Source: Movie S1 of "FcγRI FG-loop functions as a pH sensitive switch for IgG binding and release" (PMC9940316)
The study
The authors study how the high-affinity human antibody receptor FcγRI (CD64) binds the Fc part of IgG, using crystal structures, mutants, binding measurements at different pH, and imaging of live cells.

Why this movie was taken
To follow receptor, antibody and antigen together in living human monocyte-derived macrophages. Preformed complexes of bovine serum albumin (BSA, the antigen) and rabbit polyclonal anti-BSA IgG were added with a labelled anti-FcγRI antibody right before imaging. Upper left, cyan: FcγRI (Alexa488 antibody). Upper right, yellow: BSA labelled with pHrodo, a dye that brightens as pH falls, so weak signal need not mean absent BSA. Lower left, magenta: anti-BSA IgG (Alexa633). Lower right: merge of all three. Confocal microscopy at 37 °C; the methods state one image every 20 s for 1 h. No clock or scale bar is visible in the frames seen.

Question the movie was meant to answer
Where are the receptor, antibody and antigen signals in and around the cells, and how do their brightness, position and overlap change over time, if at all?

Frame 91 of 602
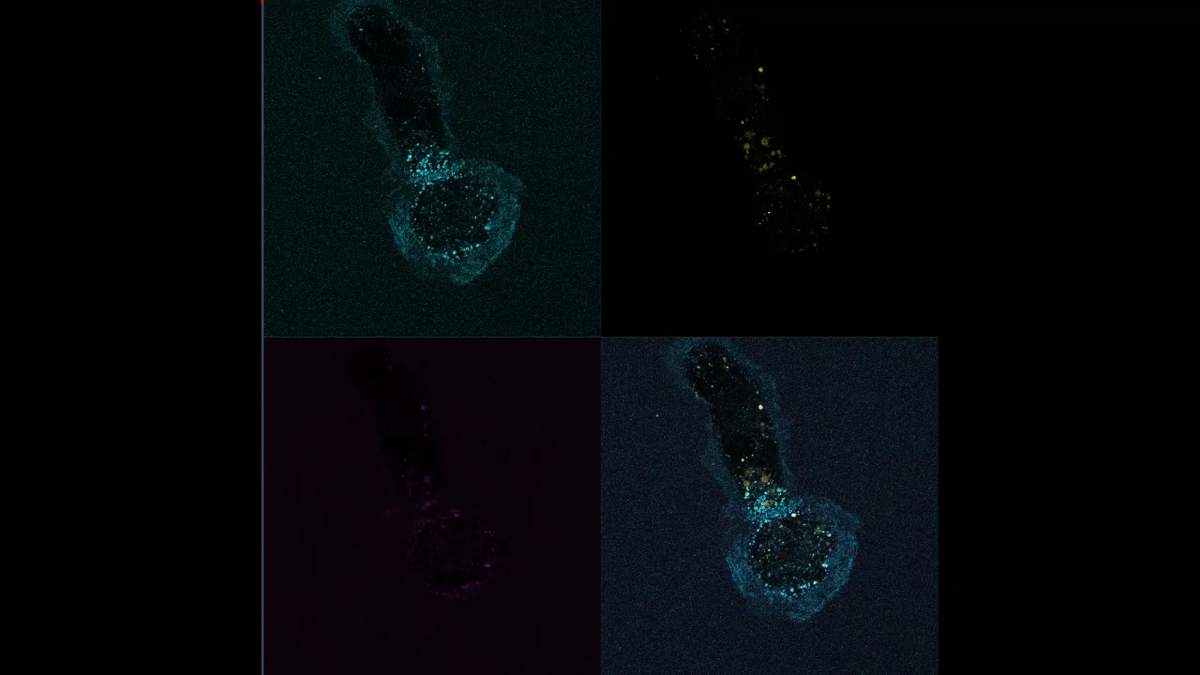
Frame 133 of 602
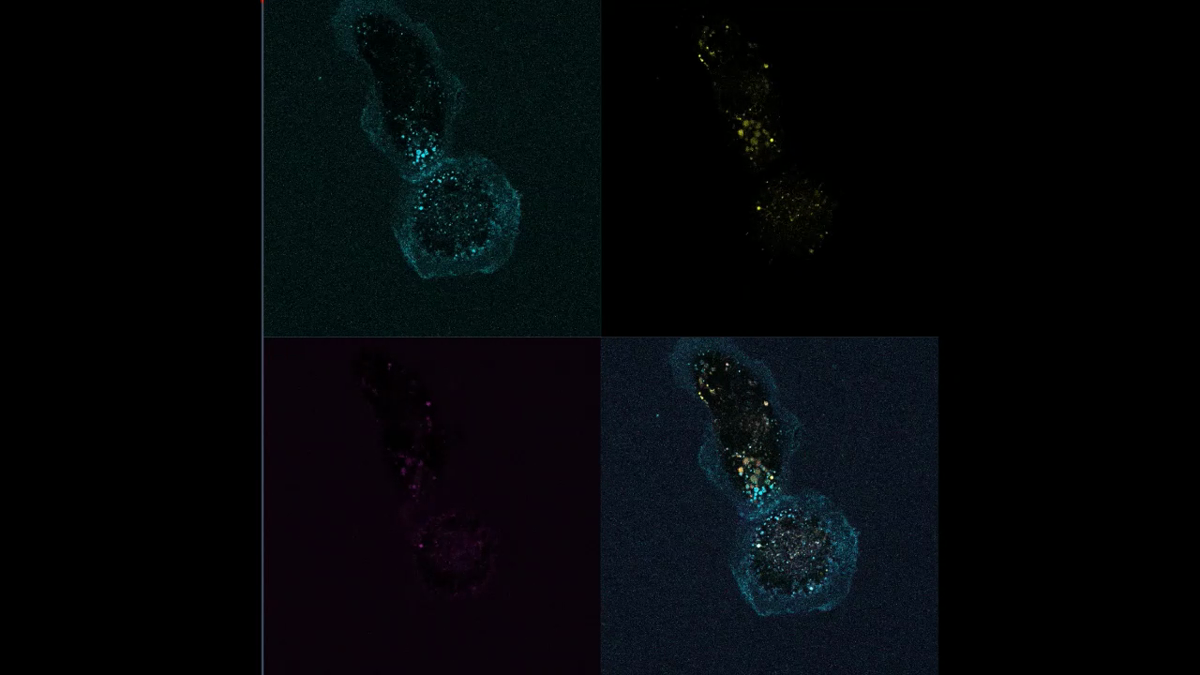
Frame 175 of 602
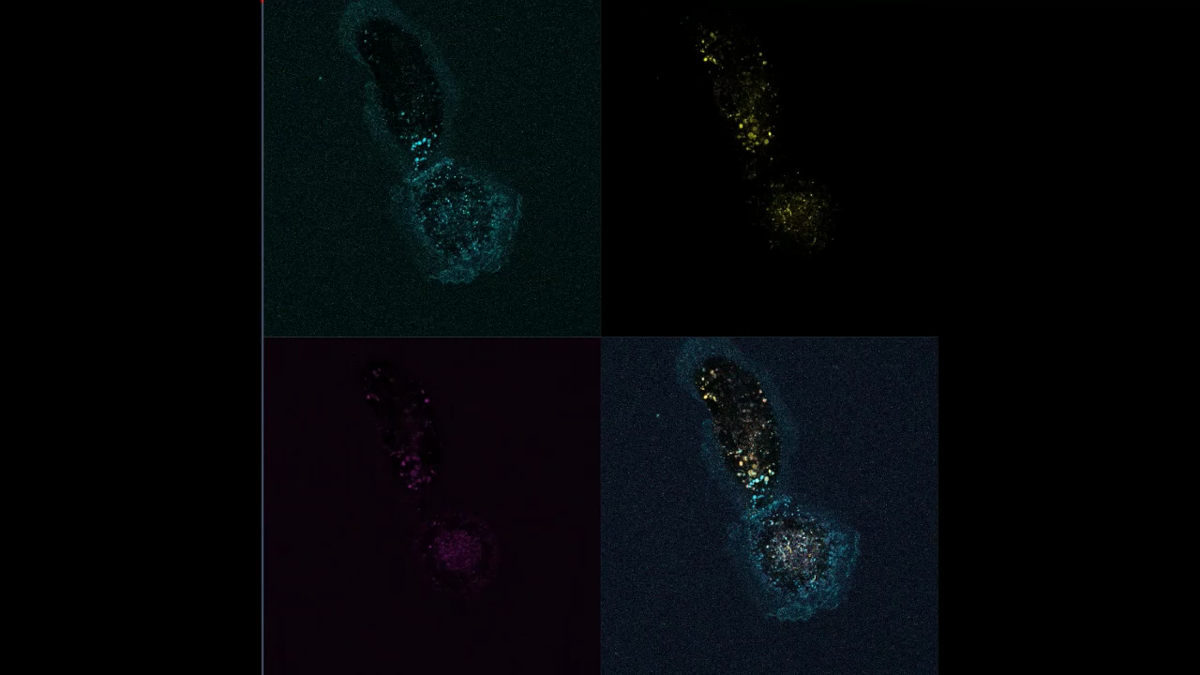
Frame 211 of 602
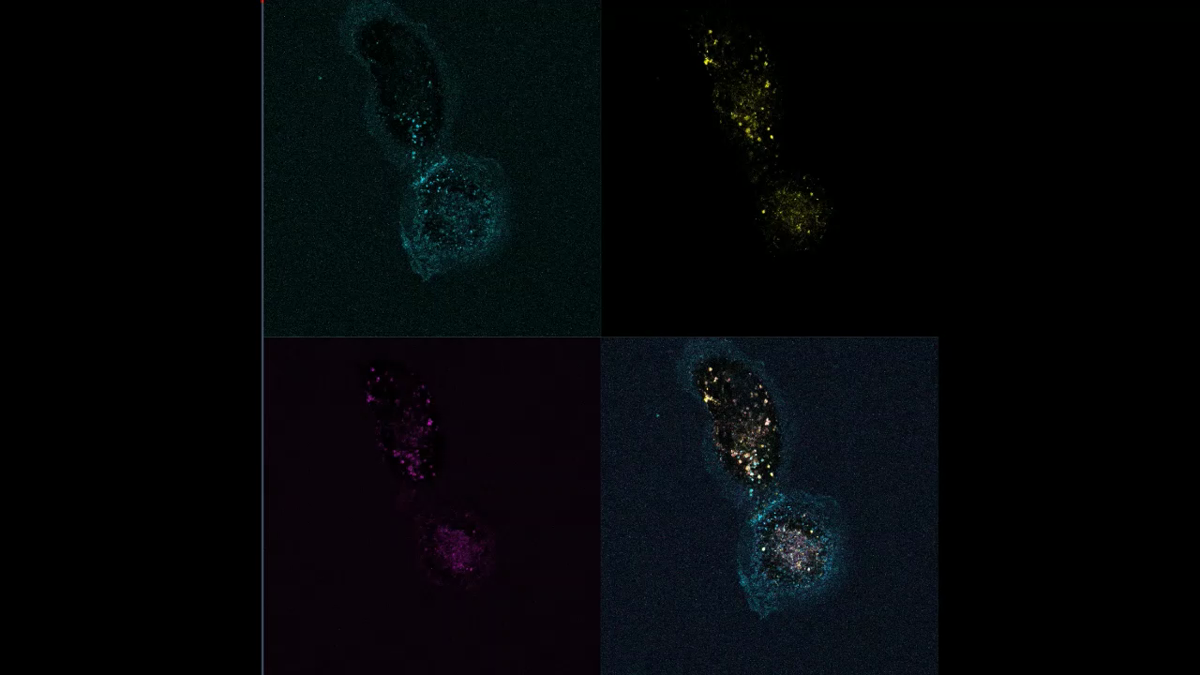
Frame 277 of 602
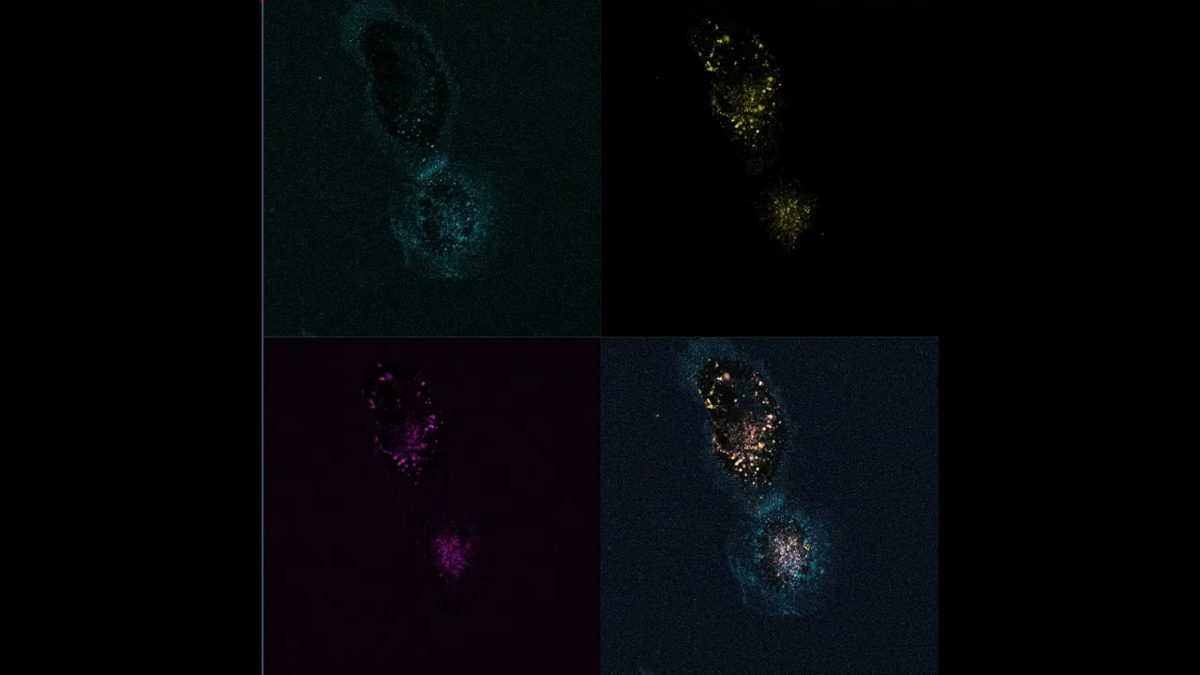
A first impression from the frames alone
FcγRI vesicles first lie beside antigen bodies, then gain antigen and IgG, then lose receptor label while cargo stays. Seen: at 91–133 bright FcγRI puncta sit mainly on the contact side of larger pHrodo-BSA bodies with partial overlap. By the earlier counts, BSA-positive FcγRI vesicles rise from about 30% (91) to 60% (175) and 70–80% (211–235), against about 20% by chance. Receptor label then nearly vanishes by 353 while BSA and IgG persist together. Established: multivalent Fc can send activating Fcγ receptors inward and to degradation. Inference: separate receptor and antigen endosomes fuse or mature into shared ones, and receptor is then recycled, degraded or stripped of label. Separation followed by convergence differs from simple joint entry in one vesicle. Bleaching and loss of the anti-receptor antibody are not excluded, and a companion movie without IgG also lost much label.

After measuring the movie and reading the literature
Receptor vesicles join antigen vesicles, then lose label
At one end of one human macrophage, spots of labelled antibody receptor at first mostly lie next to swallowed antigen, about ten minutes later mostly overlap it, and then lose their receptor label while the antigen and antibody stay.

Macrophages are usually pictured taking in receptor, antibody and antigen together. The first reader saw another order at one end of one cell. As a population trend in that region it is real; as the history of single vesicles, or a rule, it is not established. The full order appears in one of three regions. The smaller cell rises only weakly and the larger cell's far end is mixed early. No second immune-complex movie exists to test it.

Images are 20 s apart, so the window runs from 10 to 39 minutes. BSA-positive receptor puncta went from 35% (chance 18%) at 10 minutes, through no excess at 12, to 68-71% (chance about 33%) at 19-23. A mirrored control agrees: 8 of 26 puncta at 13 minutes (chance 0.26) and 15 of 20 at 19 (0.35). The side-by-side offset is clear only around 11-14 minutes.

Fourteen of 24 tracked BSA-negative puncta became positive (displaced control 0.31), and 18 of 24 moved inward; but only 10 of 22 clearly gained antibody. Antibody at receptor puncta was low at 13-15 minutes and high at 19, which is not dye acidification, yet at 10 minutes it was already about half that of antigen bodies. Cargo hidden by a dim, compressed panel is therefore a serious rival.

Receptor puncta then fell from 19 to 3 per image while BSA and antibody bodies stayed nearly constant. The no-IgG movie was level over the main interval of loss, though it faded by three quarters over the hour. Bleaching is unlikely as the main cause; recycling, degradation, dispersal and removal of the label remain untested. Faster loss in cargo-positive vesicles was not supported after adjustment.

The source's Figure 7A enlarges this same region and shows the same order; 7C plots the small rise in receptor-BSA overlap; 7B shows whole-cell receptor falling only modestly, so the loss concerns puncta. The text, with Figures 6 and 8, stresses pH-driven separation. Its early peak in receptor-antibody overlap goes against the late-meeting reading, and my rough measure from the video did not reproduce that peak.

Delivery of ligand-bound Fcγ receptors to lysosomes is known, as is antigen delivery in CD64 macrophages. What remains is a modest caution from one region: falling overlap can also come from loss of receptor label.

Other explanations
1. Cargo present from the start but below detection (neutral pHrodo, dim compressed IgG panel): about 25%. For: Figure 7C receptor-IgG overlap is highest early; 0.85 of the little early IgG signal lay on receptor (frame 47). Against: at 121-133 receptor puncta carry far less IgG than neighbouring BSA bodies.

2. Turnover: BSA-negative receptor vesicles vanish and shared ones remain. About 10% alone. BSA-negative puncta fall from about 18 to 7 per image, but positive ones rise from 4 to 14.

3. Crowding or vertical superposition: contributes (chance reaches 0.34); cannot be excluded in z.

4. Bleaching for the loss: unlikely as main cause. Video_2 receptor signal was level across frames 145-337 (202 to 210) while puncta contrast here fell about 80%; but Video_2 is one cell with mainly surface signal, fell from 262 to 202 between 97 and 145, and by about 74% over the hour.

5. Receptor recycled, degraded, dispersed, moved out of plane, or anti-CD64 label removed: cannot be separated. Figure 7B shows whole-cell receptor signal falling only modestly, so the near-loss is of puncta in this region, not of all receptor. Faster loss in BSA-positive puncta seen in step data vanished after adjustment (95% interval -0.15 to +0.13).

6. Separate uptake driven by the anti-CD64 antibody: not excluded; Video_2 has it and few interior puncta.

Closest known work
Nearest opened: PMC9940316 (source, Fig. 7): same cell, same region; the order is shown but not described. Left as new: only the vesicle counts and the reading that label loss may lower overlap.

PMC2410242 (opened): polyvalent IgG ligands may redirect Fcγ receptors from recycling to lysosomes; surface receptors down about 50% in Kupffer and J774 cells. Same principle; bulk assays, not CD64. It cites Mellman & Plutner 1984, which was not in the open collection and was not read.

PMC4166898 (passages opened): review of ubiquitin-driven lysosomal delivery of engaged Fc receptors.

PMC7928370 (passages opened): live imaging of multivalent Fc in small then large endosomes of macrophages; no antigen or receptor-label loss in passages read.

PMC11937023 (passages opened): CD64+ human macrophages deliver antibody plus pHrodo-antigen to acidic compartments; receptor itself not followed in passages read.

PMC2932722 (passages opened): parts of a complex taken up mainly by FcγRI part ways; receptor not tracked.

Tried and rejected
- Misregistration or repeated frames as cause: rejected.
- Threshold and chance model: rise survives five thresholds and a mirrored control.
- Faster receptor loss in BSA-positive vesicles: null after adjustment, not claimed.
- Gain of IgG track by track: 10 of 22, under half, no matched control run; not claimed as a rule.
- Reproducing the paper's early peak of receptor-on-IgG overlap from the video: my rough measure gave 0.07 (47), 0.23 (91), 0.15 (137), 0.30 (181), so it disagrees with Figure 7C; IgG-on-receptor (0.85 to 0.04) agrees in direction. Raw data would be needed.
- Generality: not repeated in the other two regions.
- Late cyan glow in the larger cell: diffuse; cargo under it is lower at 451 (6.6 vs 15.4) but hardly so at 599 (13.4 vs 15.4). Unexplained, left out.

